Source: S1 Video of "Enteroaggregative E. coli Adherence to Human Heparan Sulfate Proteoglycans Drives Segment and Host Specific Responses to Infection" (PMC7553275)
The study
The authors infect human intestinal enteroids (HIEs), stem-cell-derived epithelial cultures from several donors and intestinal segments, with different E. coli strains. They study how the bacteria associate with the epithelium and how the host responds.

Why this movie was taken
To follow live cultures over time with different strains. Four grey panels, apparently label-free transmitted light (the imaging mode is not stated). Top left: uninfected. Top right: EAEC042: ΔaafA, a mutant of enteroaggregative E. coli lacking aafA, the gene for the major fimbrial subunit. Bottom left: E. coli HS, a non-pathogenic control. Bottom right: EAEC 042, the wild-type prototype strain. The header reads "D109, MOI = 0.1, 15hpi": D109 is an enteroid line, apparently duodenum from donor 109; MOI is bacteria per host cell; hpi is hours post infection. Whether 15 h is the length of the recording or one time point is unsure. No running clock is visible in the first and last frames, and the frame interval is not given. The black arrows in the EAEC 042 panel were added by the authors. Scale bars 100 µm.

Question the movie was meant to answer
What, if anything, changes over time in each culture, where, and do the four conditions differ?

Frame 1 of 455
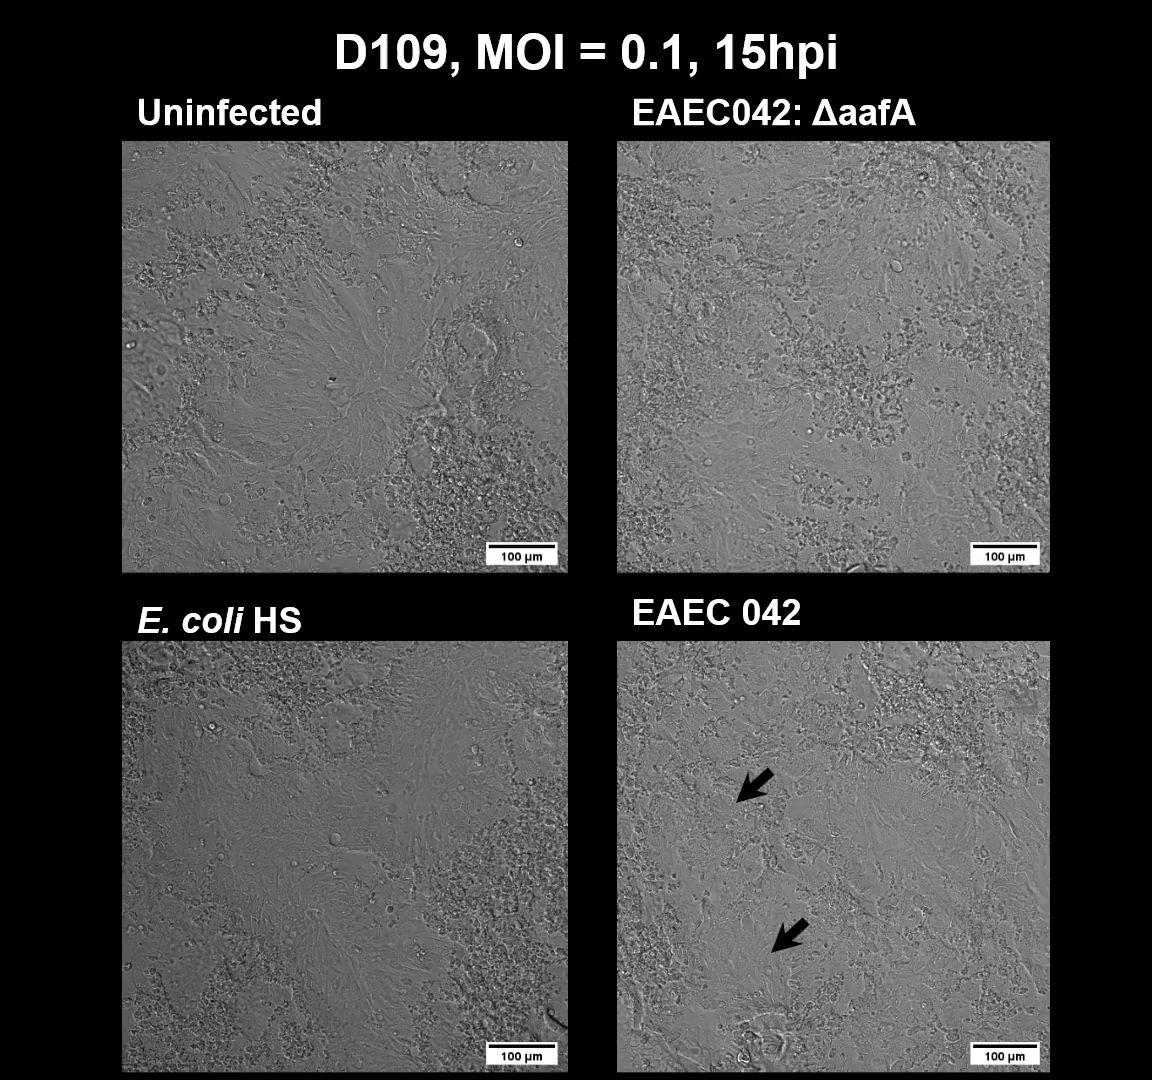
Each panel holds a human intestinal epithelium grown from the stem cells of one donor line, apparently duodenal. Such cultures can contain absorptive enterocytes and mucus-secreting goblet cells, which normally form a sealed, polarised sheet held together by tight junctions. EAEC is known from other work to grip this surface, and neighbouring bacteria, with AAF/II fimbriae built mainly from AafA, giving "stacked-brick" aggregates. The mutant therefore tests whether those fimbriae are needed, while HS separates a response to EAEC from a response to any E. coli.

All four cultures start as a patchwork. Smooth areas, some with fan-like streaks, are probably thinly spread cells or folds in the sheet; the granular patches are crowded, rounded bodies that could be packed epithelial cells or shed, dying ones, which unlabelled contrast cannot separate. The uninfected culture has both textures, so this unevenness cannot be credited to bacteria. The wild-type culture looks somewhat more broken up, but the mutant culture is patchy too, and one field each cannot make that a strain effect.

I see no definite bacterial aggregate, even at the authors' arrows, and single bacteria of about 2 µm would be near the limit of detail here. Motion will be the better evidence.

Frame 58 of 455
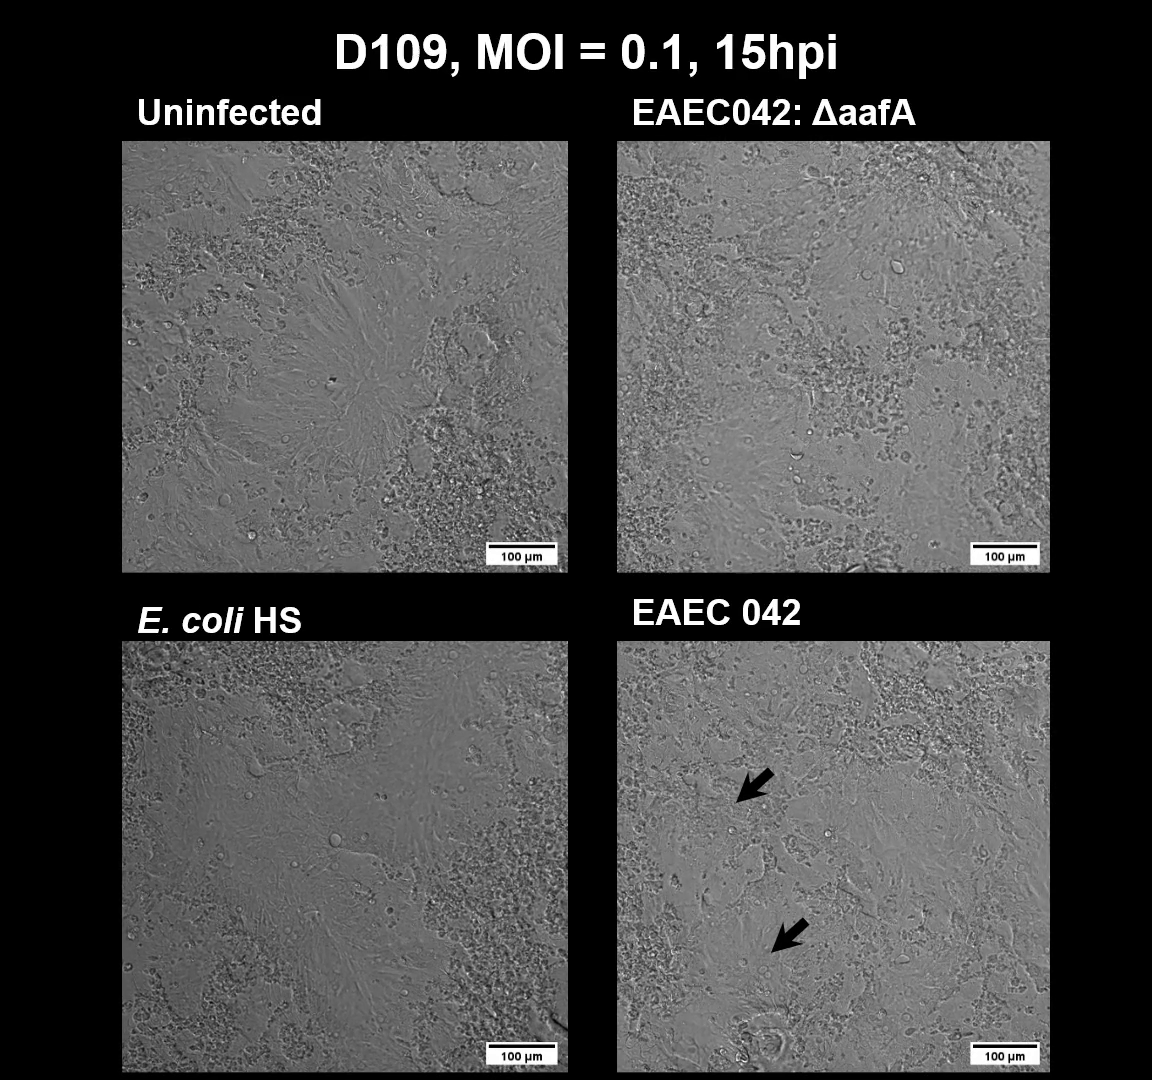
All four epithelia are holding together and changing slowly: each smooth area and granular patch can still be matched to its starting position, while the patch margins have shifted slightly, including in the uninfected culture. That shared, gradual change fits ordinary rearrangement of living cells or slow settling of the sheet, though a small focus drift could also sharpen the margins.

The clearest local event is in the ΔaafA culture. Just below its central granular patch, a single round body about 15 µm across swells at the end of a thin process near frame 24, then collapses by frame 50 into a bright crescent that persists. Its size and tether fit one cell rounding up while still attached, then deflating or folding as it dies or detaches. A single cell cannot tie this to the bacteria. The refractile oval body higher in that sheet stays put, so it is probably attached rather than floating debris.

In the wild-type culture, the granular patches keep their outlines, and neither arrow marks a growing aggregate yet. No strain-specific damage is evident.

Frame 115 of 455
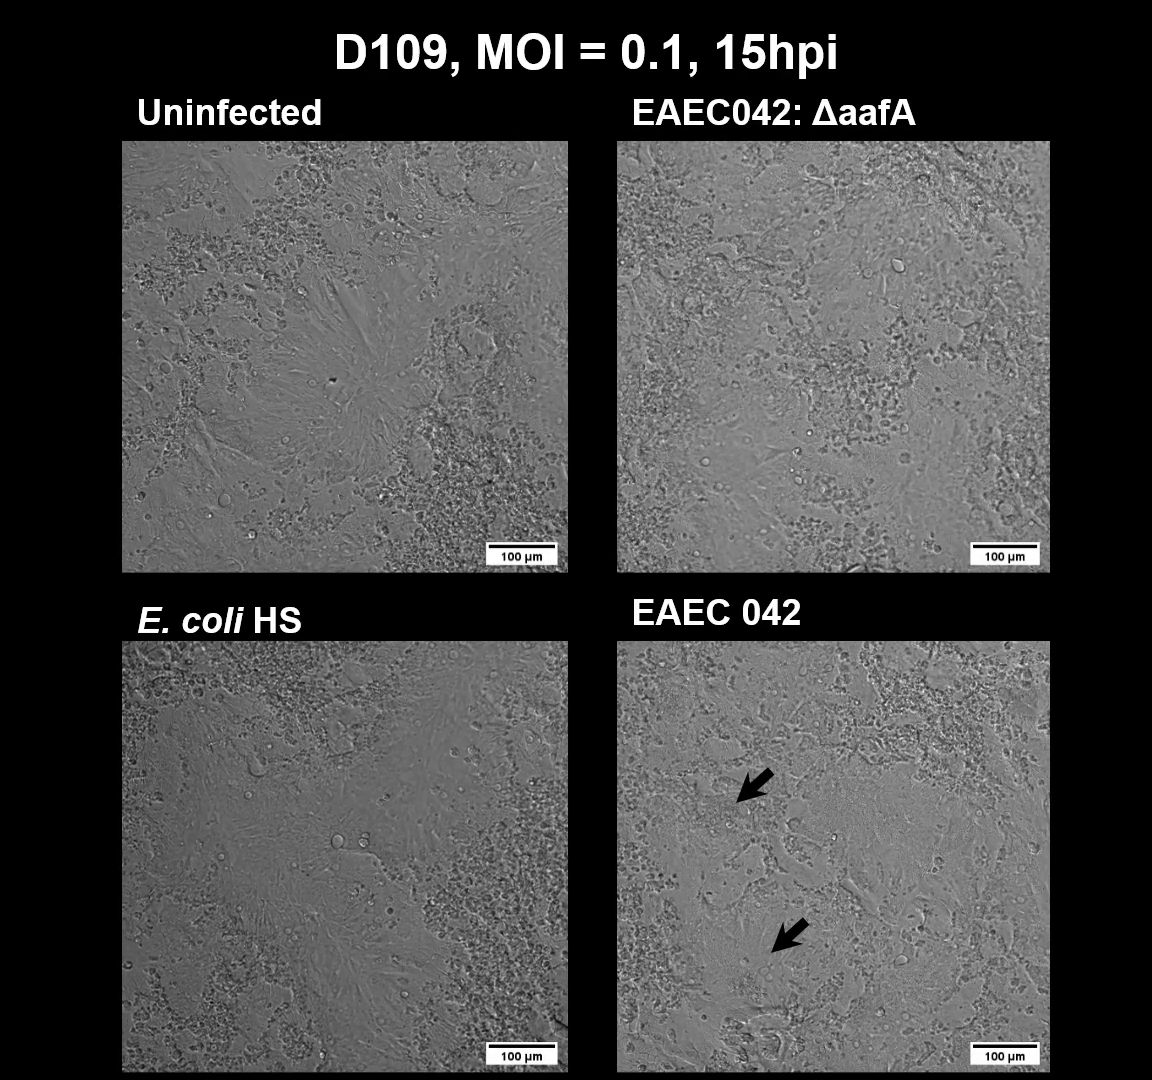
The wild-type EAEC culture now shows what is probably its first bacterial growth. From about frame 100, fine stippling spreads over the smooth area to the side of the arrows and blurs the streaks there, and by frame 80 a small cluster of fine grains has formed just beyond the lower arrow. Texture near the upper arrow also coarsens. Grains this fine, appearing at new places rather than across the whole sheet, fit dividing bacteria lying on the cells, although single bacteria remain at the limit of detail. No dense mass is visible yet, and no other culture gains a comparable stippled area.

The epithelia keep reshaping slowly without breaking up. In the ΔaafA culture, the narrow row of bodies below the central patch fills out into a broader cluster, and the crescent-shaped cell shrinks to compact bright bodies, as expected of a dying or detaching cell. In the HS culture, a second round body joins a small one beside a large sphere near frame 100; shedding, blebbing or division could produce it. The uninfected sheet also remodels, so bacteria are not needed to explain these host-cell changes.

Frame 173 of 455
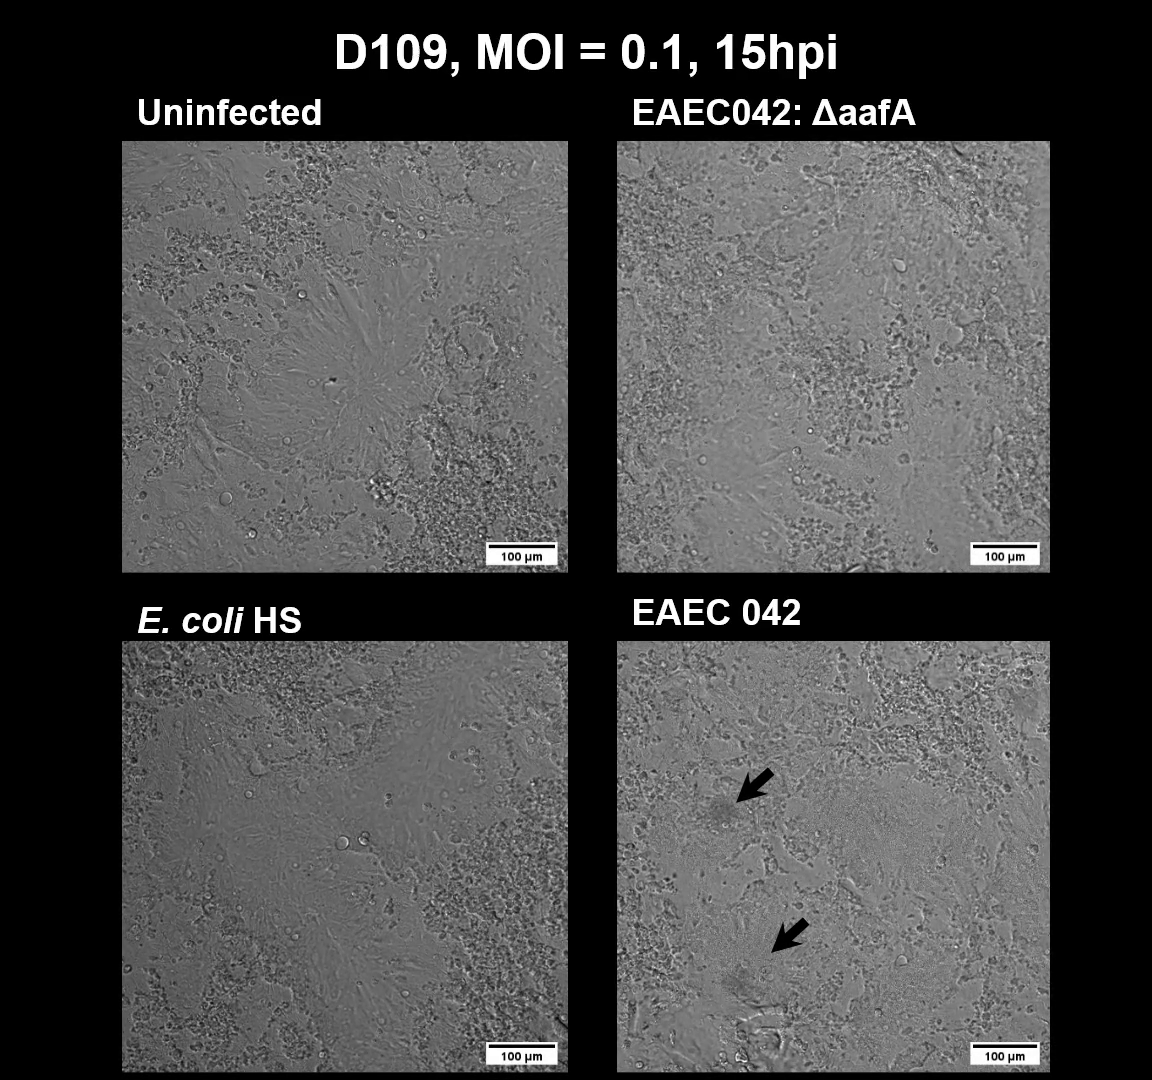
The wild-type EAEC culture is now building what are probably bacterial aggregates on the epithelium. A diffuse dark patch emerges just beyond the tip of each arrow, the upper one by about frame 130 and the lower by about frame 145, and both reach roughly 45 to 50 µm while staying nearly in place. The lower one grows where the cluster of fine grains lay. Gradual thickening at fixed sites fits attached bacteria dividing and capturing neighbours through AAF/II, rather than a drifting clump settling. The fine stippling also spreads to about a tenth of the field, so a thin, dispersed population probably surrounds the compact masses. Individual bacteria remain unresolved, so trapped mucus or piled dying cells could contribute to the patches.

No comparable patch appears in the uninfected, HS or ΔaafA cultures, as expected if clustering needs the fimbriae, though one field each is thin evidence.

The host sheet around the patches stays largely continuous, so aggregation is not yet accompanied by obvious damage there. Near the lower patch, the ring-like structure opens into smoother, sharper folds, suggesting local lifting or retraction. The uninfected sheet also changes, with a cluster of rounded cells becoming refractile at a patch margin, so cell rounding alone does not indicate infection.

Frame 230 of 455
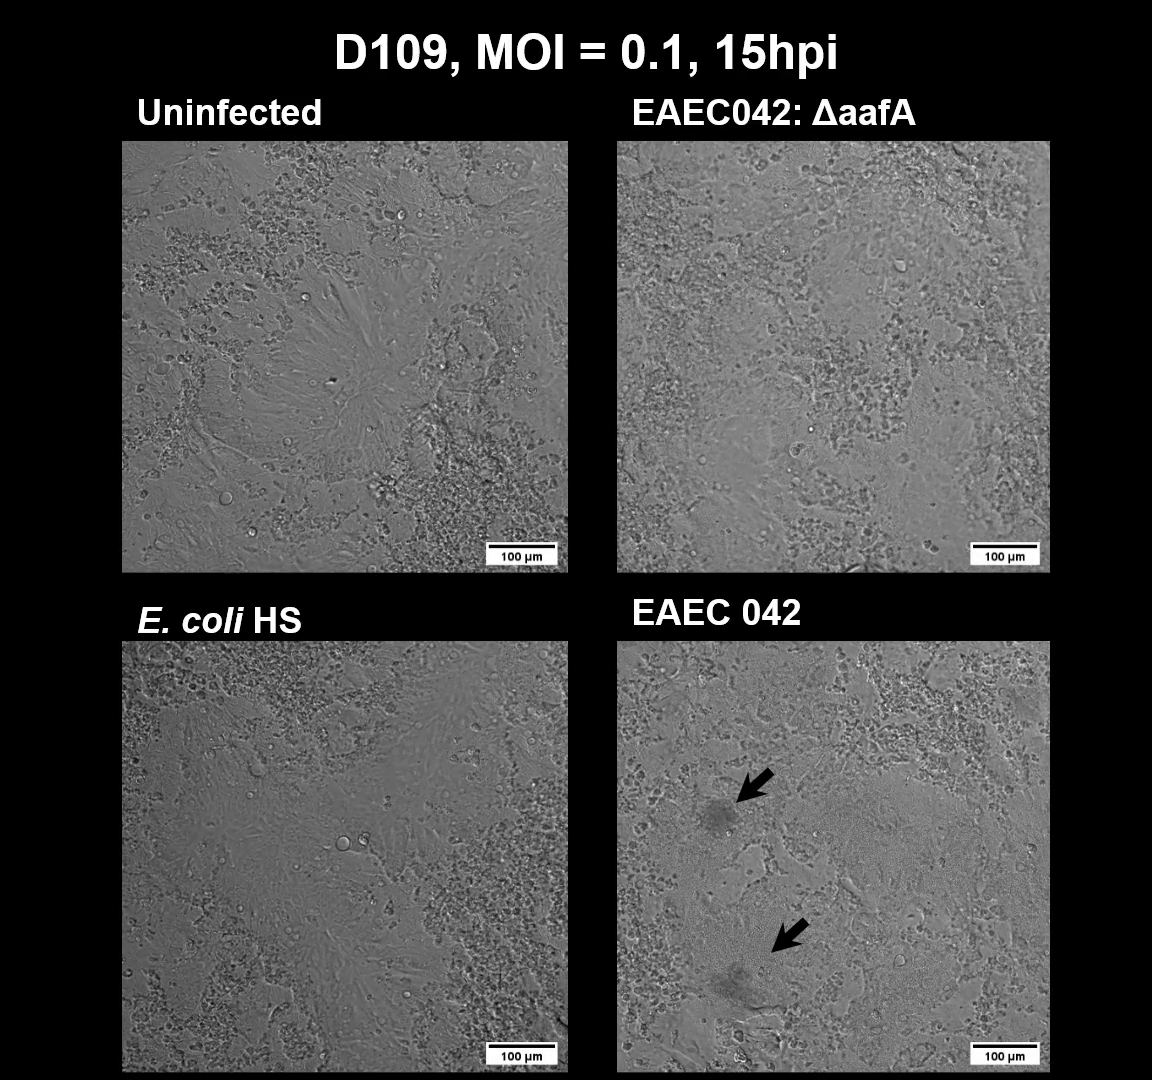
The wild-type EAEC patches keep maturing where they formed, and younger ones are already starting. The upper arrowed patch becomes denser and more rounded, about 50 µm across, while the lower one darkens and broadens into an irregular, lobed mass about 60 µm across. Faint shadows also emerge by about frame 200 near the top of the sheet and along the stippled area to the side of the upper patch. Growth at fixed sites again favours attached bacteria multiplying and holding their offspring together, probably through AAF/II. The shadows over the stippling suggest that parts of a thin, dispersed layer are thickening into new aggregates. Mucus or dead cells could still be mixed in.

The epithelium around them remains largely continuous, and the sharp folds near the lower patch are still present, so that patch of sheet is neither lifting further nor flattening much.

The ΔaafA and HS cultures still show slow rearrangement but no comparable patch. In the uninfected sheet, the refractile rounded cluster stays in place and varies only slightly in brightness, so these cells have rounded up lastingly without being lost.

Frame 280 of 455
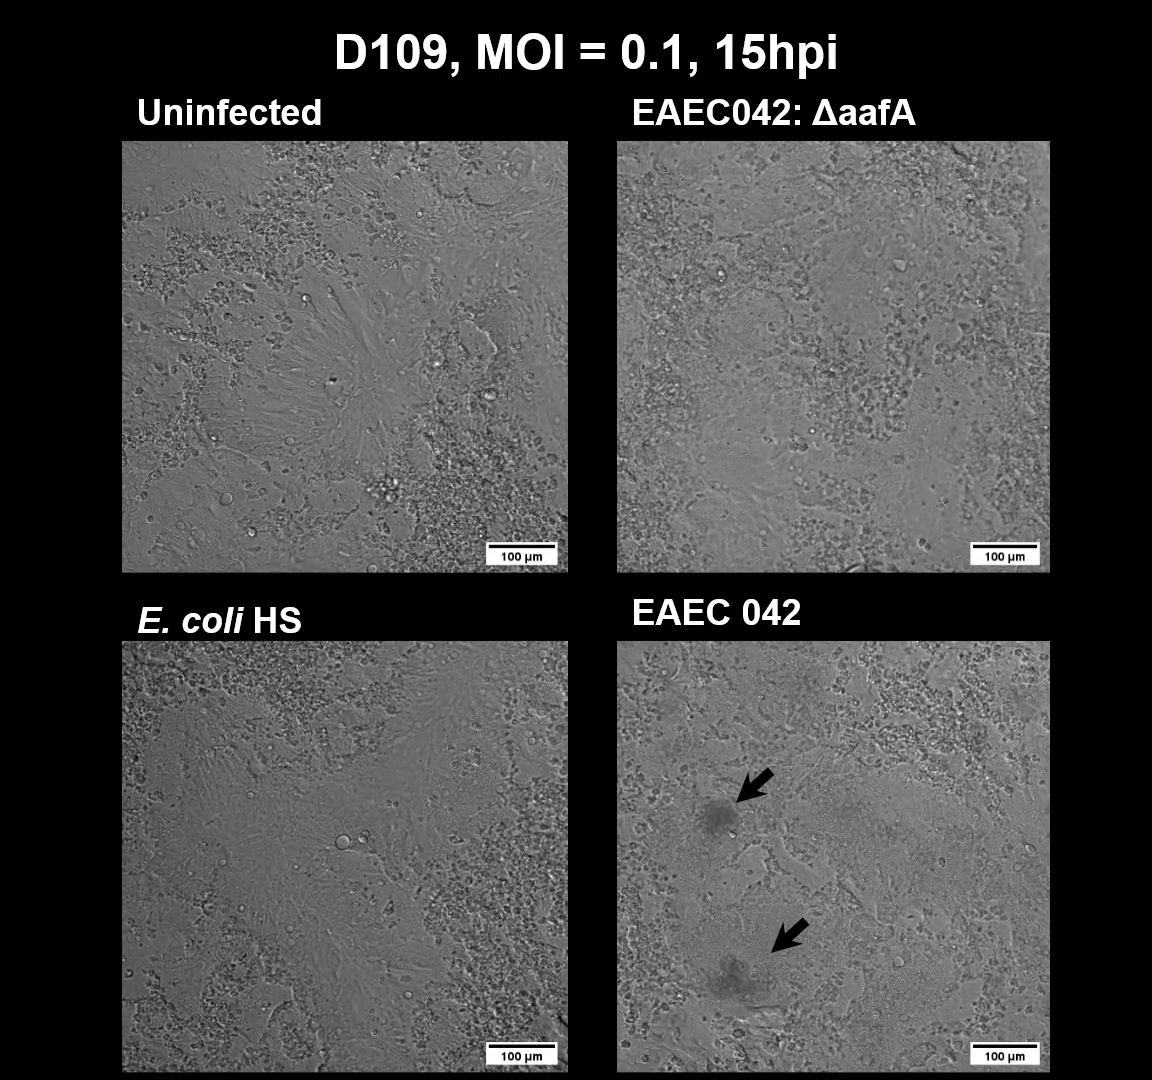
The wild-type EAEC culture is colonised at more sites, as well as thickening at the first two. The upper arrowed patch darkens with little change in width, as if the bacteria are piling up more than spreading, while the lower one sends lobes sideways to nearly 100 µm. The fainter shadows near the top and to the side of the upper patch persist, and the side group resolves into a row of separate spots. Separate spots at fixed positions favour young aggregates growing on their own sites over drifting material. The folds beside the lower patch flatten to a dark edge, so they were a passing change in sheet shape.

The HS culture begins to show fine stippling in one smooth area near its far edge, from about frame 260, possibly the first visible layer of dispersed bacteria.

The ΔaafA culture forms no dense, fixed patch. A single round cell below its central patch is joined by others to make a small compact group, so rounded cells are gathering rather than dispersing. A broad shadow crosses this field near frame 280 and moves on within a few frames, so it lies above the cells. In the uninfected sheet, a second group of rounded cells turns refractile beside the ring-shaped structure while the first remains.

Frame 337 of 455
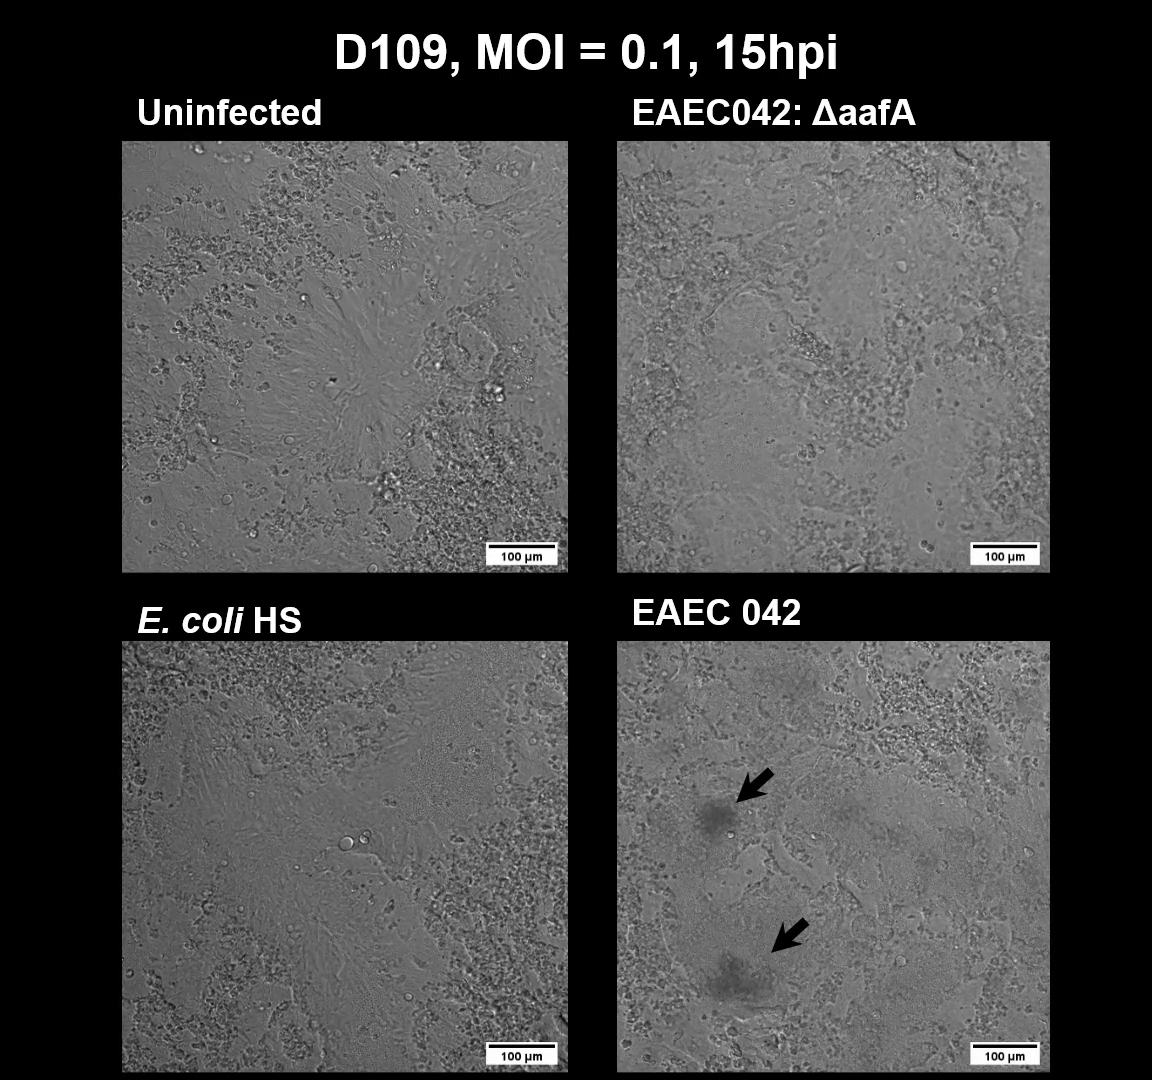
The HS culture now carries what is probably a spreading layer of dispersed bacteria. Fine stippling advances across its smooth areas behind a visible border, covering the streaks and growing from about 4% to 10% of the field. A moving border, with cells ahead of it still sharp, argues for a layer extending over the surface rather than a focus change. The layer stays thin and forms no dark mass, so HS appears to grow here without clumping.

The wild-type EAEC culture remains colonised at several sites. The shadows near the top and to the side of the upper arrowed patch become more distinct, and others darken toward the far side from the arrows. The lower arrowed mass fills in between its lobes, as expected if neighbouring microcolonies merge. The upper one barely widens and its outline softens, so its growth may now be upward or slowing. The whole field also dims and loses sharpness, perhaps because bacteria are clouding the layer above the cells.

The ΔaafA epithelium remodels without comparable dark patches: a smooth area gains a sharp, arched border while rounded bodies beside it gather into a compact granular cluster. Spreading cells could be pushing these bodies together, but loss of adhesion is also possible. This sheet too is losing sharpness, whereas the uninfected one is not.

